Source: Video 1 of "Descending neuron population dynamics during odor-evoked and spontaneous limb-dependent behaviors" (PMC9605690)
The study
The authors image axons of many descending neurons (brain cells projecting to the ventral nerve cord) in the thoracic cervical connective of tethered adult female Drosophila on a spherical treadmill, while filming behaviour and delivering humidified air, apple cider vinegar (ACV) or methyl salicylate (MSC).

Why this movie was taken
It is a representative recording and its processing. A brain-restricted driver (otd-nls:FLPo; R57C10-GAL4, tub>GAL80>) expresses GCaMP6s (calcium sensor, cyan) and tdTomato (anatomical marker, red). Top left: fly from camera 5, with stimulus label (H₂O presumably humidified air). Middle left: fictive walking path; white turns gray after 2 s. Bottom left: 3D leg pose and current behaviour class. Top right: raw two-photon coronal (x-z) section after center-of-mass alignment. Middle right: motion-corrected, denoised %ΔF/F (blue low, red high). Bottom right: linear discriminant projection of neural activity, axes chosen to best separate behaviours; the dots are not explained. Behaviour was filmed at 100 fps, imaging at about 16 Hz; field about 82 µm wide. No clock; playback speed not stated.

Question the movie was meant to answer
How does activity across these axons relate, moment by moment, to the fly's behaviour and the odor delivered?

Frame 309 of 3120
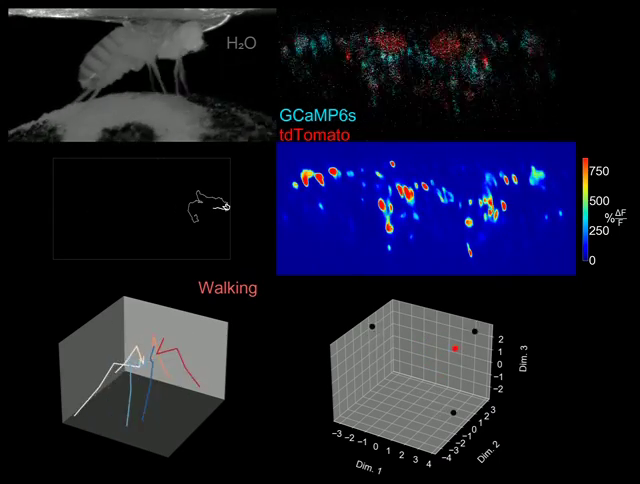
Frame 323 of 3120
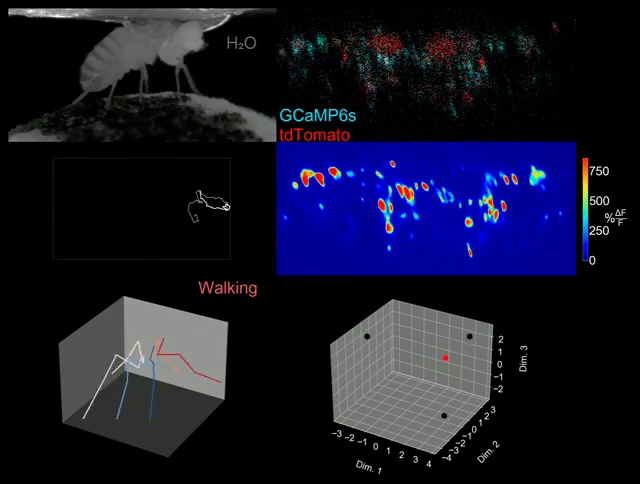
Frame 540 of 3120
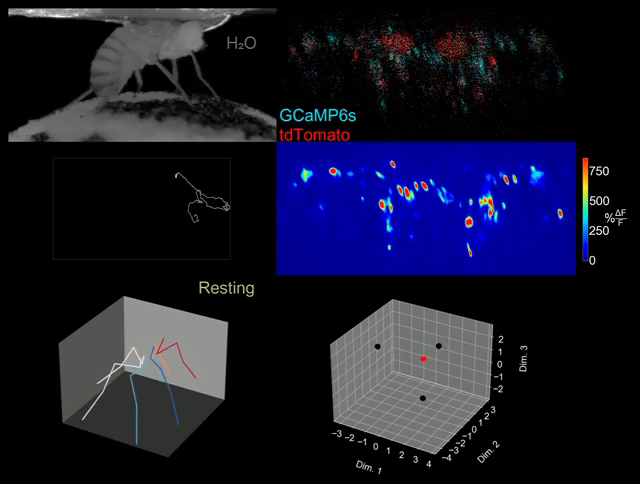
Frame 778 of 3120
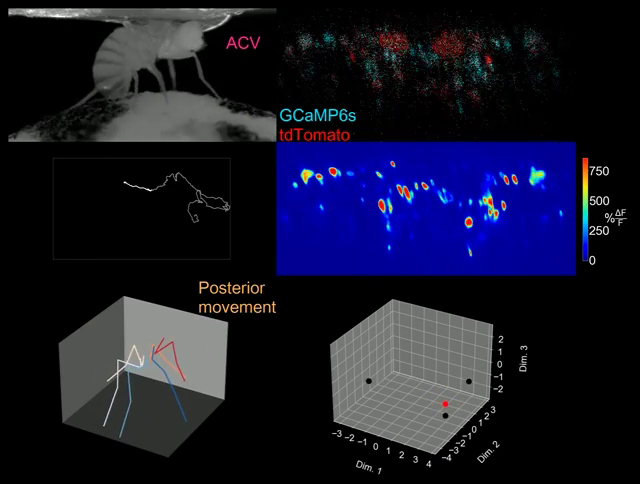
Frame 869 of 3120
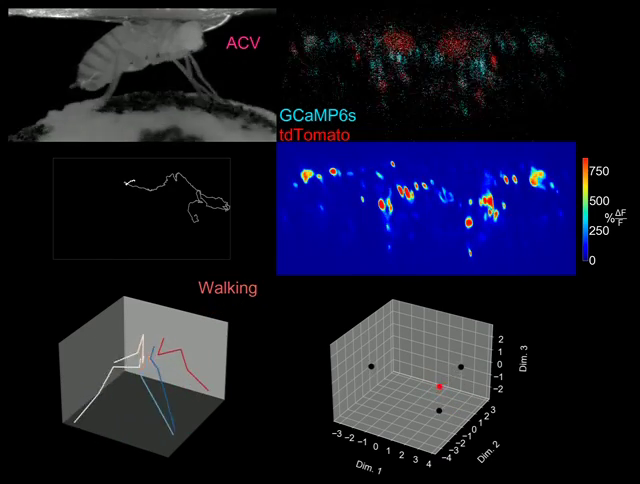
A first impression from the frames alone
Head grooming recruits the ventral pair unequally, and the right side joins strongly only in one bout. Frames: the left ventral axon is strong in all four head-grooming bouts (near 179, 1069-1158, 1692, 2493-2582). Its presumed right partner is intense only in the second bout (1158-1261) and weak or late in the others. In that bout the small lateral grooming axon on the right is also clear. Knowledge: the study's companion movie links asymmetric activity in a putative pair (DNx01) to unequal leg contact with the antennae. Inference: the axons may carry touch feedback from each antenna rather than a bilateral grooming command, so the left-right ratio could show which antenna is being handled. Unequal indicator expression or baseline could also produce a fixed bias, but would not easily explain why the right axon varies between bouts.

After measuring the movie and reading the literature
Paired antennal-touch axons fire unequally during head grooming
In one fly, the large left ventral axon brightened in all 4 head-grooming bouts while its right partner was strong in only 1 of 4, a one-sidedness the paper already reports and links to which antenna the legs touch.

What could not be tested comes first. Video 1 does not show which antenna the fly was touching, and my attempt to score its forelegs from the drawn pose failed. The cause of the asymmetry in this movie is therefore inferred from the paper's other data.

What is seen is clear. Two large axons low in the neck connective brighten with head grooming, but unequally. The left was strong in 4 of 4 bouts. Its right partner was strong in 1 of 4, weak in 2 and absent in 1. The raw panel, free of ΔF/F clipping, agrees: left green/red goes from 0.62 to 1.03, 1.29, 1.75 and 1.03; right from 0.50 to 0.49, 1.04, 0.60 and 0.71. Since the sides peak in different bouts and the red marker stays near-steady, a fixed expression bias does not explain it. A brighter, more medial right axon is a decoy; the paper marks the lower, lateral one.

The paper already reports this. It describes a ventral pair with asymmetric activity when one antenna is touched, plots both sides with simulated contacts, shows responses to air puffs without grooming, and proposes DNx01, neurons from the antennae. In Video 5 the active side matches the stated side in all 3 rows by the end. Later connectomics classes DNx01 as sensory.

Some measurements cut the other way. In Video 5's right-touch row the left axon barely rose despite 10 sampled frames of left contact. In Fig 5b prediction and recording part company at several peaks. In Video 1 the right axon follows a simple grooming regressor poorly (r=0.20, below the decoy's 0.28), and its two clearer rises come around or after the ends of both odour pulses, which coincide with grooming. I put antennal touch at about 75% for this movie.

One remainder is the small lateral grooming pair, whose sidedness I did not find in the text. It switches sides between bouts, but its favoured side matches the ventral pair in only 1 of 4 bouts of Video 1, against 2 of 2 one-sided rows of Video 5. That is too little for a claim. Fig 1, Figs 3 and 4 and several supplements were not opened. The headline finding is real and already published.

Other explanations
One-sided motor command or head rotation during one-sided grooming: not separable in Video 1; the CO2-puff result argues against it for the ventral pair. About 12%.
Odour switching: R-b begins to rise in bout 2 at about the time ACV ends (label change at 1075) and in bout 4 after MSC ends (2425). So 2 of 2 odour offsets precede an R-b rise; 0 of 2 odour onsets (775, 2125) do, and bout 3's small rise falls in humid air. Both offsets coincide with grooming, so this is not excluded by the movie. About 5%.
Fixed expression or baseline bias: explains some scale difference (Fig 5b axes 5000% and 2500%; F0 is a pixel minimum across trials), but the raw ratio changes between bouts. About 3% as sole cause.
Motion or focus: red at R-b dips near frames 300-350 and 1300, outside the grooming bouts, and stays near-flat within them. About 2%.
Display saturation: hides left amplitudes, cannot remove a right response. About 1%.
Wrong partner: true for R-a, not for R-b. About 2% residual.

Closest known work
Nearest: PMC9605690 (source; opened, large parts of text plus Figs 2 and 5). Same claim, same neurons, apparently same fly; it adds collision replay, CO2 puffs and identity. Nothing is left as new for the ventral pair except the per-bout numbers of Video 1; the lateral pair's side bias is the only remainder.
PMC12222017 (opened, passages): DNx01 and DNx02 are sensory descending neurons; DNx01 responds to antennal mechanosensory stimuli; DNx02 is predicted to respond to eye touch. No grooming recordings in the passages read.
PMC4599031 (opened, passages): aDN grooming command circuit; no per-bout left-right recording in the passages read.
PMC7652415 (opened, passages): Johnston's organ subpopulations eliciting antennal grooming; not these axons.
PMC13246004 (opened, passages): head bristle connectome, left side, no recording of this pair.

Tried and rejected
R-a (193,82) as the partner: rejected. Scoring foreleg position from the drawn pose: blue-leg segmentation failed (median 6 pixels), no result. By eye, pose crops did not show which antenna was touched. Labels first read from a wrong window, then out of memory; fixed in a check. Aligning Video 1 with Fig 5b by eye: not claimed. Onset and bootstrap analysis: refused, calls exhausted. My first draft said the lateral pair's bias has the same sign as the ventral pair's; the numbers support that in only 1 of 4 bouts of Video 1, so it is withdrawn.

